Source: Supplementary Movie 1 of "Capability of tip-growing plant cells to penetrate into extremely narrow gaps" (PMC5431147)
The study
The authors build microfluidic devices of PDMS (a silicone polymer) with artificial gaps as small as 1 µm, and test how three kinds of tip-growing plant cells (pollen tubes, root hairs and moss protonemata) react to these physical obstacles.

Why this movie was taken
It is part of the pollen tube experiments. A cut, pollinated style of Torenia fournieri is placed in the device inlet; pollen tubes leave the style and grow in microchannels filled with growth medium, which lead each tube towards a gap. The gap here is 1 µm wide and the channels are 4 µm high; a pollen tube is normally about 8 µm in diameter. Single greyscale transmitted-light view with no fluorescent marker; the plant is probably wild type, but this is not stated for this movie. 60x objective, one image every 10 s, printed clock (min:sec) from 00:00 to 29:50. Scale bar 20 µm.

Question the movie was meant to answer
What happens to a pollen tube's shape and growth when its channel narrows to a gap much smaller than the tube's diameter?

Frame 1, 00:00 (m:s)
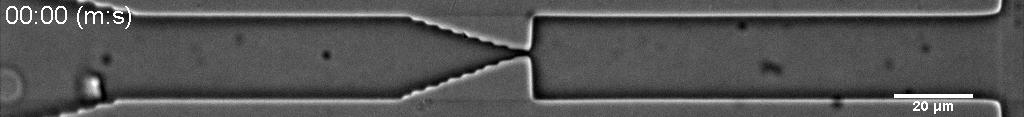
A pollen tube is a single cell that carries two sperm cells through the style to an ovule, and it lengthens only at its tip. From work on other pollen tubes, turgor supplies the driving force, while actin-guided vesicles deliver soft, highly methyl-esterified pectin to the apex. Behind the apex, the wall stiffens through pectin de-esterification and calcium cross-linking, then callose deposition, so the shank holds its diameter [PMC4844286]. A tip-focused calcium gradient and ROP GTPase signalling keep secretion confined to the dome. The vegetative nucleus and the sperm cells travel forward inside the tube.

The experiment asks whether this machinery can build a tube through a 1 µm slit, about one-eighth of its normal width. The tip must deform its wall locally while still secreting, or else stall, turn or burst. The 4 µm ceiling should already flatten an 8 µm tube before it reaches the slit.

A tube is just arriving: its smooth, rounded apex shows a few micrometres inside the field, at the mouth of the roughly 20 µm wide channel. The funnel, the slit and the chamber beyond still hold only medium and scattered specks. Any later change of shape at the gap can therefore be assigned to this cell.

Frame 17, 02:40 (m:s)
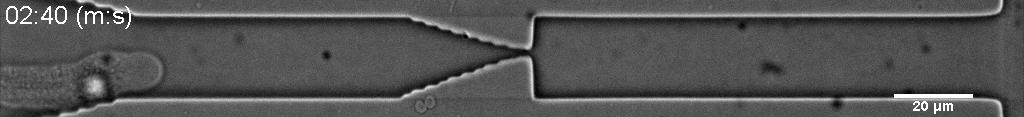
The pollen tube is growing steadily into the channel. The tip advances about 36 µm in 160 s, roughly 13 µm/min, while granular cytoplasm fills the shank behind a smoother apex. That clear dome fits the vesicle-rich zone from which larger organelles are excluded in other pollen tubes. The shank is about 10 µm wide, close to what an 8 µm cylinder would reach if flattened under a 4 µm ceiling.

At the channel mouth the tip meets a small fixed obstacle beside the tapering wall by about 01:10. Growth slows to roughly 9 µm/min, then the dome bulges past on the free side, with its outline also closing partly over or under the obstacle, and recovers to about 14 µm/min until 02:30, leaving a bend in the tube. Probably the soft apical wall yielded where it was unopposed and secretion followed, though contact could also have repositioned the growth site. The slit, still about 90 µm ahead, remains untested.

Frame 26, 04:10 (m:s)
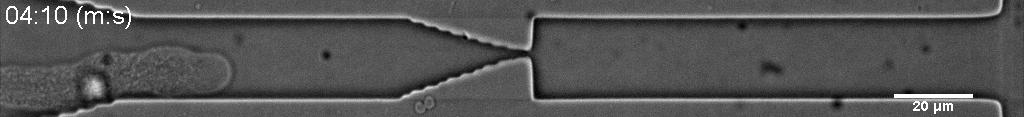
The pollen tube slows almost to a stall once its tip is about 15 µm beyond the obstacle, then widens and accelerates down the channel. The tip gains only about 1 µm from 02:40 to 03:00 (roughly 4 µm/min), recovers to about 11–12 µm/min by 03:20 and reaches nearly 18 µm/min after 03:40.

As growth recovers, the dome broadens from about 9–10 to 12–13 µm, then gives rise to a narrower tip of about 10 µm. The swelling stays where it formed, as expected if the maturing shank wall preserves the width set at the apex. Probably secretion and wall yielding spread over a wider dome, then refocused. Flattening under the ceiling could contribute, but alone would not explain the renewed narrowing. Because the tip had already cleared the obstacle, a delayed effect of that contact, the dome's approach to the channel sidewall or a spontaneous growth oscillation could each explain the pause.

Granular cytoplasm follows into the new segment while the apex stays smoother, consistent with maintained polarity. The slit remains about 75 µm ahead, so these changes are not responses to it.

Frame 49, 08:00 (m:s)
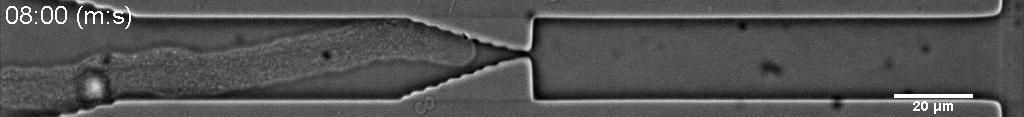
The pollen tube has reached the funnel and is being steered toward the slit by contact with its sidewall, without slowing. The apex advances about 62 µm, at roughly 14–15 µm/min until 06:00 and then 16–20 µm/min. It grows obliquely, passing over or under a fixed speck without hindrance, and meets the sloping wall by about 07:20. By 08:00 it has turned along that wall, with its tip about 14 µm from the slit.

The older swelling keeps its place while new tube is added ahead, so extension remains confined to the apex and the shank holds its shape. Probably the glancing wall blocks expansion on one side, while turgor and secretion continue to extend the free side. Active repositioning of the growth site, or a chemical cue, cannot be excluded.

Granular cytoplasm still follows a smoother dome, so polarity appears intact. The leading end is only slightly narrower, around 8 µm, as the opposite wall closes in; strong squeezing has yet to begin.

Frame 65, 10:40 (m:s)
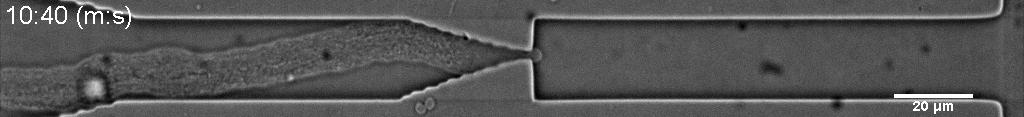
The pollen tube pushes its tip through the 1 µm slit, then almost stops elongating. The apex keeps its earlier pace down the funnel, about 20 µm/min at first, and is moulded into a wedge that reaches the slit by about 08:50. A smooth bud shows on the far side by 09:20. It reaches only about 2–3 µm by 09:50 and barely changes afterward, so the tip has passed but sustained growth has not resumed.

The soft apical wall evidently yields to a small fraction of the tube's normal width. The bud stays rounded, with no cytoplasm spilling into the chamber, so the cell has not burst. The shank neither balloons nor sprouts a new tip, consistent with a stiffer wall there.

Granular cytoplasm remains in the funnel behind a clearer wedge, while streaks along the shank suggest continued streaming. Probably the slit limits vesicle delivery to the bud, or the small, highly curved dome lowers wall tension; the growth machinery may also need to re-form beyond the gap.

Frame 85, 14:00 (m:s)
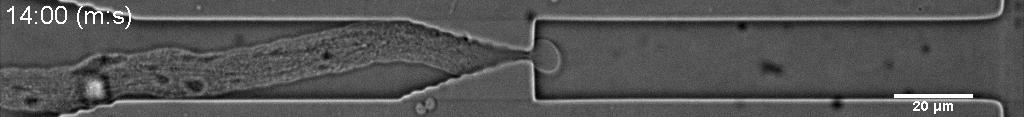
The pollen tube resumes expansion beyond the slit, swelling its bud back toward normal tube width rather than continuing as a 1 µm thread. The bud creeps from about 2.3 to 3 µm long by 11:50, then accelerates to about 2–2.5 µm/min, reaching about 7 µm long and 8–9 µm wide by 14:00. That is still far below the 20 µm/min seen in the funnel.

The bud widens as it lengthens and keeps a smooth outline, so this is wall expansion, not leakage. Probably turgor acts through the slit: as the dome's radius grows, wall tension rises and yielding speeds up, while secretion supplies new wall. Increasing vesicle delivery could also explain the acceleration; neither is measured here.

Coarse granules still stop in the funnel behind the clear wedge. Dark oval bodies become conspicuous in the older shank after 13:30, probably vacuoles, though unlabelled contrast cannot rule out nuclei. Whether the dome will refocus into directional tip growth is not yet clear.

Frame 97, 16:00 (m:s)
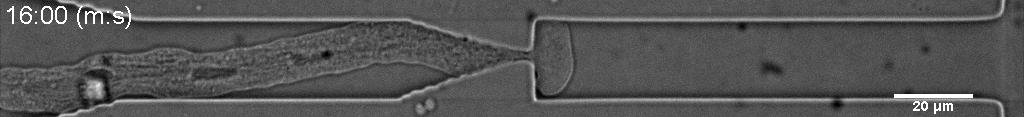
The pollen tube keeps expanding beyond the slit but has not restored a narrow tip, instead spreading sideways until it almost spans the chamber. The bulge widens from about 9 to 19 µm by 15:40, roughly twice normal tube width. It advances only from 7 to about 10 µm and nearly stops after 15:20. One flank meets its chamber sidewall by about 15:30, while the other still lies a micrometre or two short.

Its projected area roughly triples, at perhaps a third of the rate in the funnel, so the cell still enlarges considerably but with poor directional focus. Probably secretion and wall softening are spread over the whole dome, while turgor stretches it under the ceiling. Passive yielding of weak wall could contribute. The smooth, intact outline argues against rupture.

Granular cytoplasm now fills the formerly clear wedge down to the slit, from about 15:00, and fine granularity appears in the bulge by 16:00. The apical organelle-free zone in the funnel has therefore broken down and small organelles probably begin to cross, although a slow focus change may exaggerate the contrast.

In the older shank, the dark bodies change from oval to elongated as they move, showing continued streaming. There are too many for all to be nuclei, so most are probably vacuoles. Shape change alone does not settle this, because a labelled vegetative nucleus in the authors' companion movie also stretches and bunches.

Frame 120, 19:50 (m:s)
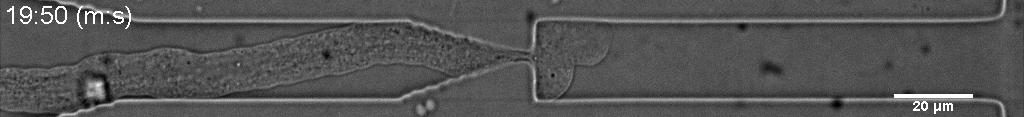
The pollen tube refocuses growth beyond the slit, building a new tip from one flank of the swollen bulge. Forward expansion pauses until about 16:40. By 17:20 the dome's corner against one chamber sidewall, the wall the bulge had reached first, begins to protrude. It then advances about 9 µm by 19:50, at roughly 3–4 µm/min. The lobe rounds out to about 11 µm wide, near the flattened tube's normal width, while the rest of the bulge front barely moves. Extension is therefore local again, but much slower than in the funnel.

Probably secretion and wall loosening have gathered at this flank while the remaining dome stiffens, as in shank maturation. Local yielding of a weak patch of wall under turgor could look similar at first, though the lobe's steady advance and tube-like width favour renewed polarity.

Distinct granules move inside the bulge from about 16:10, before the new tip appears. A bright granule lies within the slit at 19:40 and one sits at its exit 10 s later, so small organelles probably do pass. In the shank, a dark, deformable body moves toward the funnel, slips back and fades from view before reaching it, so its passage is not shown.

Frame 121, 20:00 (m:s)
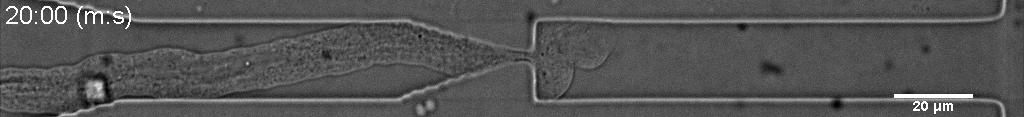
The pollen tube continues its slow extension from the flank lobe beyond the slit, with no change of growth mode in these 10 s. The lobe's front moves forward by at most about 1 µm, close to the limit of what can be measured here, and compatible with the earlier 3–4 µm/min. The rest of the bulge stays put, and the cleft between it and the lobe remains, so expansion still appears to be confined to the new tip.

The outline remains smooth and closed, and the shank keeps its width in the funnel, so the cell is still intact and probably turgid. This interval is too short to show whether the lobe is speeding up. It also cannot separate renewed polar secretion from local yielding of weak wall; sustained advance at a constant width would favour the former.

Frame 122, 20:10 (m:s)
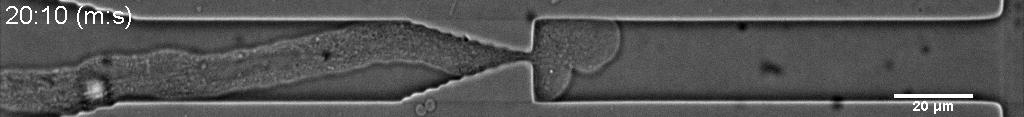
The pollen tube keeps its renewed growth confined to the flank lobe beyond the slit, with no clear change of mode in these 10 s. The lobe's front lies roughly 1–2 µm further into the chamber, while the cleft and the rest of the bulge stay nearly where they were. Taken literally, that step would exceed the earlier 3–4 µm/min. However, the focal plane shifts between these frames and moves the apparent cell edge, so I would not yet call it an acceleration.

The lobe remains smooth and rounded but is now about 13 µm wide, so it is probably broadening as it lengthens; part of this step, too, may come from refocusing. The shank in the funnel keeps its shape, so the cell is intact and probably still turgid. Fine granules stand out more in the bulge, but the same refocusing could explain this, so it is not evidence of new organelle passage through the slit. Focused secretion at the lobe remains the likelier explanation, with local yielding of weak wall still possible.

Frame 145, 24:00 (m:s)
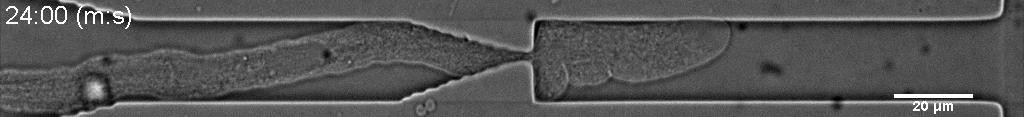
The pollen tube has restored sustained tip growth beyond the slit and is accelerating along one chamber sidewall. The apex advances about 28 µm, from roughly 5–6 µm/min at first, through about 7, to nearly 10 µm/min by 24:00, about half the funnel speed. The original bulge and its cleft stay fixed while new tube is added ahead, so this steady, directional extension now strongly favours renewed polarity over yielding of a weak wall patch.

The growth zone was not constant in width: the tip narrows against the sidewall by 21:30, then broadens, leaving a second notch that is clear from about 22:10. Probably secretion drifted within the dome before settling, and the maturing wall recorded it. The new segment is about 13–15 µm wide, still broader than the shank.

Granular cytoplasm fills the new segment behind a somewhat smoother apex, so probably enough material crosses the constriction to support growth, although vesicle transport itself is unresolved.

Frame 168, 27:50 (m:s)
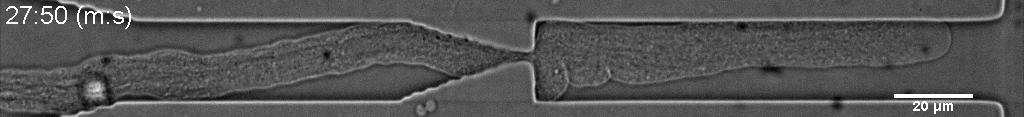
The pollen tube completes its recovery beyond the slit, regaining both fast tip growth and roughly its earlier width. The apex advances about 56 µm, speeding up from about 11 to 16 µm/min by 26:30 and then holding near that rate. This is close to its pace before the slit and at the low end of its funnel speed.

As it accelerates, the tube tapers from about 16 µm wide near the second notch to about 11–12 µm behind the apex, similar to the flattened shank upstream. Probably secretion and wall yielding have contracted to a smaller apical zone. The notches and broad early segment stay fixed, recording the less focused phase.

Granular cytoplasm fills the new length behind a smoother apical cap, while the tube at the slit remains tightly constricted. Sustained growth therefore suggests that cytoplasm and wall precursors still pass, probably by streaming, although local synthesis could contribute. Passage of the vegetative nucleus or sperm cells cannot be resolved here.

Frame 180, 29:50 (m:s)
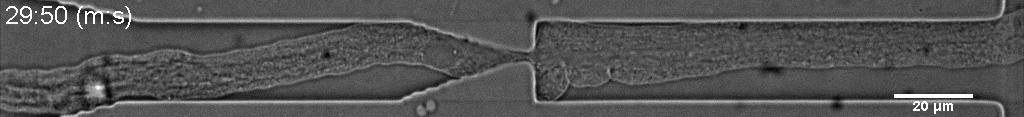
The pollen tube holds its recovered growth rate and grows out of view. The apex advances about 16 µm by 28:50, at roughly 15–17 µm/min, and reaches the edge of the field at about 29:00. Its segment inside the chamber stays about 12 µm wide, while the bulge and notches near the slit remain fixed. Growth is therefore still confined to the apex, with polarity and width control intact; the speed of the last 50 s cannot be read. As the tip emerges from the chamber's open end, its outline swings slightly around the corner of the sidewall it had followed, probably because that wall no longer restrains it.

A large, smooth, granule-poor body becomes distinct in the funnel from 28:50, more wedge-like at 29:10 and then a rounded oval about 8–9 µm long. It backs a few micrometres away from the slit by 29:50 and is not seen to cross. It is probably a deformable vacuole, though a nucleus or sperm cell cannot be excluded without a label.

The tip is already leaving view when this body appears, so its effect on growth cannot be judged. Nor does its retreat prove that the neck bars large bodies: in the authors' companion movie, a labelled vegetative nucleus pauses before a 1 µm gap, then threads through, followed by both sperm cells. Whether they cross in this tube remains unresolved.

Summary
A pollen tube is a single cell that elongates only at its apex. From other work, turgor stretches soft, newly secreted wall there, while the maturing shank wall holds its width [PMC4844286]. Here the tube entered the channel at 00:00, squeezed past an obstacle, nearly stalled about 15 µm beyond it around 02:40–03:00, swelled, then refocused. It followed the funnel wall (07:20–08:00) at up to about 20 µm/min, became wedge-shaped and reached the slit by 08:50. A small bud emerged by 09:20, and elongation almost stopped until about 11:50. The bud then ballooned to about 19 µm wide by 15:40, and its advance paused. Granular cytoplasm filled the wedge down to the slit from about 15:00, and distinct granules moved in the bulge by 16:10. From 17:20 one flank beside a chamber sidewall produced a new lobe, which accelerated from 3–4 µm/min to about 16 µm/min by 26:30 while the new tube narrowed to 11–12 µm. The apex reached the field's edge at about 29:00. Probably secretion and wall yielding spread over the dome after the slit, then refocused. Bulge and notches persisted, recording this history.

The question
The tube deforms to pass a gap about one-eighth of its normal diameter, survives, and regains tip growth. Its tip narrows to fit the slit (08:00–09:20), elongation nearly stops, and the emerging dome swells wider than the normal tube (16:00). Directional growth then restarts from one flank (17:20–20:10), and width and speed largely recover by 26:30–28:50, leaving a tightly constricted neck. The movie answers the shape and growth question clearly for this one tube. It does not show the mechanism, how often tubes succeed, or whether this tube's vegetative nucleus and sperm cells cross. The authors' companion movie of a labelled tube does show a vegetative nucleus and both sperm cells passing a 1 µm gap, and a review concludes that such tubes could probably fertilize [PMC8579190]. Success is not universal: wider Camellia tubes stalled at openings below 10 µm and often burst after a passage [PMC8579190], and Torenia tubes free to grow elsewhere rarely enter narrow slits [PMC6404937].

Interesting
First, the new tip arose at the bulge's flank against the sidewall that the bulge had reached first (about 15:30), and the tube then followed that wall. Contact may bias where polarity re-forms, or the site may be chance; confidence is low with one tube. Imaging ROP activity, calcium and secretion in chambers with offset or distant sidewalls would test this.

Second, the tube swelled and then narrowed after both the obstacle and the slit. This suggests a common response in which slowed growth broadens the secretory zone before it refocuses. The first stall came after the tip had cleared the obstacle, so contact need not be the trigger. I am moderately sure of the pattern, less of the cause. Pectin methyl-esterification and exocytosis reporters, with briefly slowed growth in unobstructed tubes, could separate this from mechanical effects.

Third, granules were moving in the bulge at least a minute before the new tip appeared, so resupply through the neck may permit refocusing. The order is suggestive only, because a slow focus change also affects granule contrast. A smooth body about 8–9 µm long later backed away from the slit (29:50), yet the companion movie's nucleus bunched before its gap and then threaded through in about two minutes, so the neck may delay rather than bar large, soft bodies. Vesicle, tonoplast, nuclear and sperm markers in the same tube would show what crosses and when.

